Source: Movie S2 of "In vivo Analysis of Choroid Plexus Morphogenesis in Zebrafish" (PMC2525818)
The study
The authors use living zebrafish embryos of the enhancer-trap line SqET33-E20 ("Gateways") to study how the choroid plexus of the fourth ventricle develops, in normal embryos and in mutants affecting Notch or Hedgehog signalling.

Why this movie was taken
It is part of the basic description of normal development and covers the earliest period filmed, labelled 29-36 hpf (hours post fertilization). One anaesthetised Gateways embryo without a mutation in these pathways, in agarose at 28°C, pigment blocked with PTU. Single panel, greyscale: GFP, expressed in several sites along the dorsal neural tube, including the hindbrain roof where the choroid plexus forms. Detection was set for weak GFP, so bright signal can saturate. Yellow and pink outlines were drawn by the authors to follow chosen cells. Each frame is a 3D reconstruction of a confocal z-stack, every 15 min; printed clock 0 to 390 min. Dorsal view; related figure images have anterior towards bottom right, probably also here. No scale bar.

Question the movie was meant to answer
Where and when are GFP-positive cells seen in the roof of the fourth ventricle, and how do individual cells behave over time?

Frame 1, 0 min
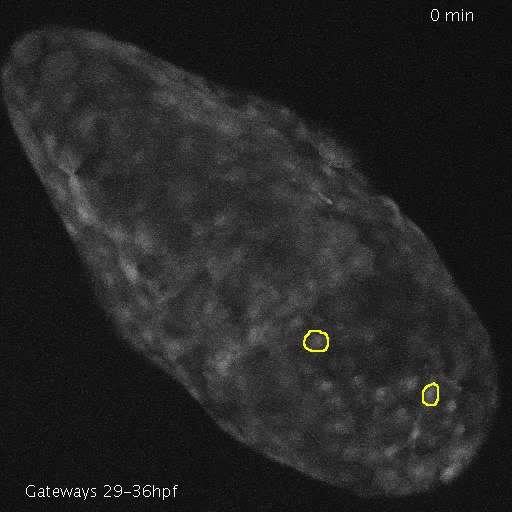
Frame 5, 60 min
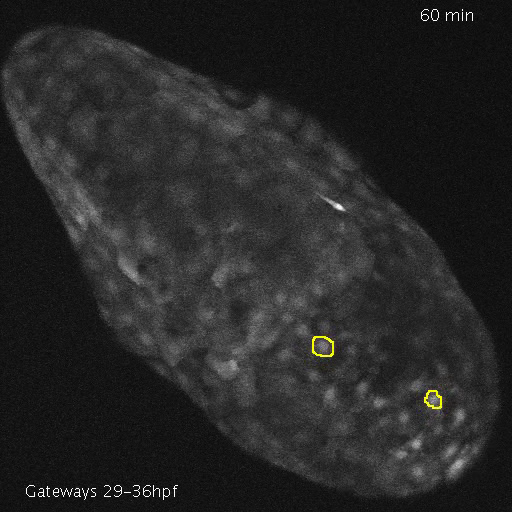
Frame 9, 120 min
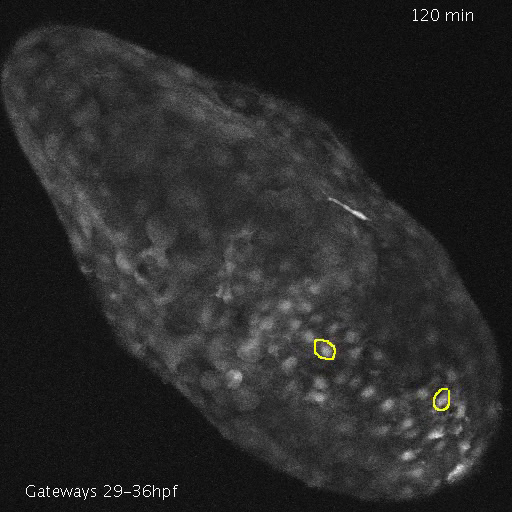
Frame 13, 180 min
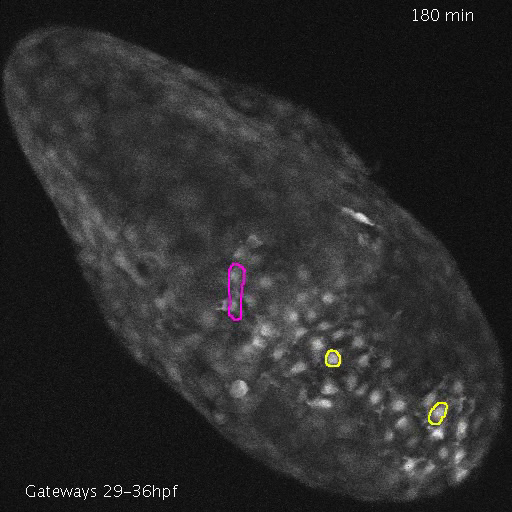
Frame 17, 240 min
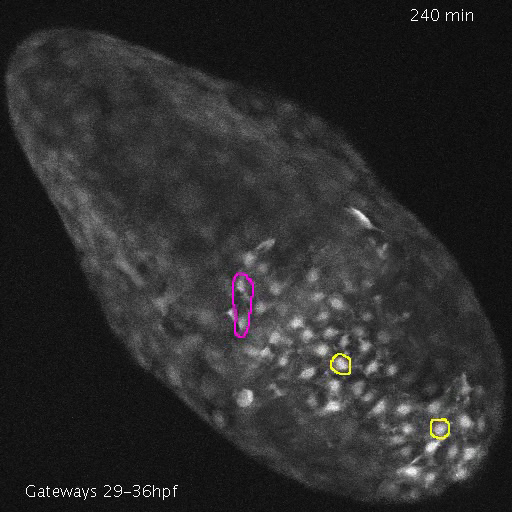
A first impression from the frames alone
Reporter onset may sweep from anterior to posterior. Seen: cells near the probable anterior end are distinct and brighten first (frames 1-5), the central field resolves next (frames 5-9), and the cells in front of the posterior group become distinct last (frames 13-17). The cells appear largely in place. Inference: a graded signal or a maturation wave could switch the enhancer on in order along the axis, instead of at random. Alternatives are embryo tilt that places the anterior tissue at a more favourable depth, or two domains with independent onset times.

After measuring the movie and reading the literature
Back of hindbrain roof lights late; no sweep
In this one zebrafish embryo the front and middle of the hindbrain roof begin to glow at about the same time and only the rear part crosses the brightness threshold later, which is not a clear wave and could be due to dimmer or deeper cells.

No wave along the axis is established. The tests that would settle it, depth correction and several normal embryos filmed through onset, could not be run: the movies are projections and only this one shows normal onset.

The roof of the fourth ventricle becomes visible as its cells gain GFP. Display background is stable while cells rise, so the rise is real. The first reader described front, then centre, then rear. The last step is there. Among 47 well-tracked cells of 70, all 10 rear cells cross the contrast threshold after the median of 12 anterior cells (medians 17.5 and 7, p 0.006). Three other thresholds give p 0.005 to 0.078.

The first step is not. Twenty-one central cells have median 8, against 7 in front, the two author-outlined cells rise together, and cells of all three regions are visible in frame 1. The neck between front and centre tends to be late (median 22, n=7). When each cell is scaled to its own final contrast, front and rear no longer differ (p 0.39). Rear cells may therefore be dimmer, deeper or slower to rise, and need not start later. Whole-field correlations are weak, though a delay half the size described would usually be missed.

I had first concluded that onset runs from the midline outward. That is now only a possibility. It holds in all cells, but in the central field it loses significance among well-tracked cells (5 of 10 lateral cells later than every medial cell, p 0.23) and reverses when final brightness is held constant.

Other movies do not repeat front-first order. In S3, a normal recording starting after onset, rear cells are brighter. The smu stripe rises posterior first by a crude measure, and the mib movie is not decisive.

The source paper says some cells are at the midline when first detected and others emerge from rhombic lips, the pink ones being in the late region. Figs 1 and 5 and Figs S1-S3 plot no onset order; Figs S2 and S3 lack the clear two-group pattern at 36 hpf. Later work describes midline pioneers with cells added at the edges.

The simplest account is front and centre together, with the rear filling in as the field grows, perhaps exaggerated by brightness. Its cause is untested. A rear lag in this single embryo is what remains.

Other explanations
1. Dimness, depth or tilt makes rear cells cross a fixed threshold late: about 50%, may act together with the best explanation. For: no difference in half-rise; opposite brightness gradient in the differently mounted S3. Against: contrast 25 still hints at a lag (7.5 v 1.5, p 0.078); no z-stacks to test it.
2. True front-to-back wave or graded signal: about 12%. For: rear lag by threshold, p 0.005-0.08 in well-tracked cells; near-axis cells rho -0.34, p 0.03. Against: front and centre together, late neck, half-rise, S3, S7.
3. Separate domains with independent onset: about 35%, compatible with the best explanation. For: two groups in this movie and in Fig. 1B. Against: Figs S2B and S3B show a continuous or single group at 36 hpf, so separation varies.
4. Centre-outward onset: about 35%. For: lateral rho 0.45 in all 70 cells, 0.35 in 47 well-tracked cells. Against: half-rise 0.18, p 0.23 well tracked; reversal with final brightness; brightness v lateral distance weak in frames 1-7 and dependent on the axis chosen in S3 (rho -0.15 to -0.45).
Not exclusive, so they do not sum to 100%.

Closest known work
Nearest, PMC2525818 (opened, source): same movie; midline cells first detected, others recruited from rhombic lips. Left over: the measured rear lag, in one embryo and by threshold only.
PMC6395062 (opened, passages): midline cells pioneer the squamous hindbrain roof, veil cells add at the edges; widening is early at rhombomeres 2, 4 and 6. It tracks roof formation, not this reporter.
PMC2528000 (opened, passages): Et(Mn16), roof GFP at 2.5 days, no axial order in the passages read.
PMC4231874 (opened, passages): review; Gateways midline early, mammalian medial and lateral fields differ in timing.
PMC4226144 (opened, passages): sj2 line, cells move from outer rhombomeres and from the spinal cord; no onset order.
PMC5770639 (opened, passages): Gateways in other midline organs; no axial order found.

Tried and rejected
Fixed axial bins, because tissue drifts through them. First-detected frame as onset, because faint links reach noise. Correlation alone as a verdict: it hid the rear lag that the front-versus-rear comparison shows. Centre-outward onset as the firm answer, after well-tracked cells and final-brightness control. S5 interior-spot measure, contaminated by bright processes. S3 as firm support for a lateral effect, because it depends on axis choice.

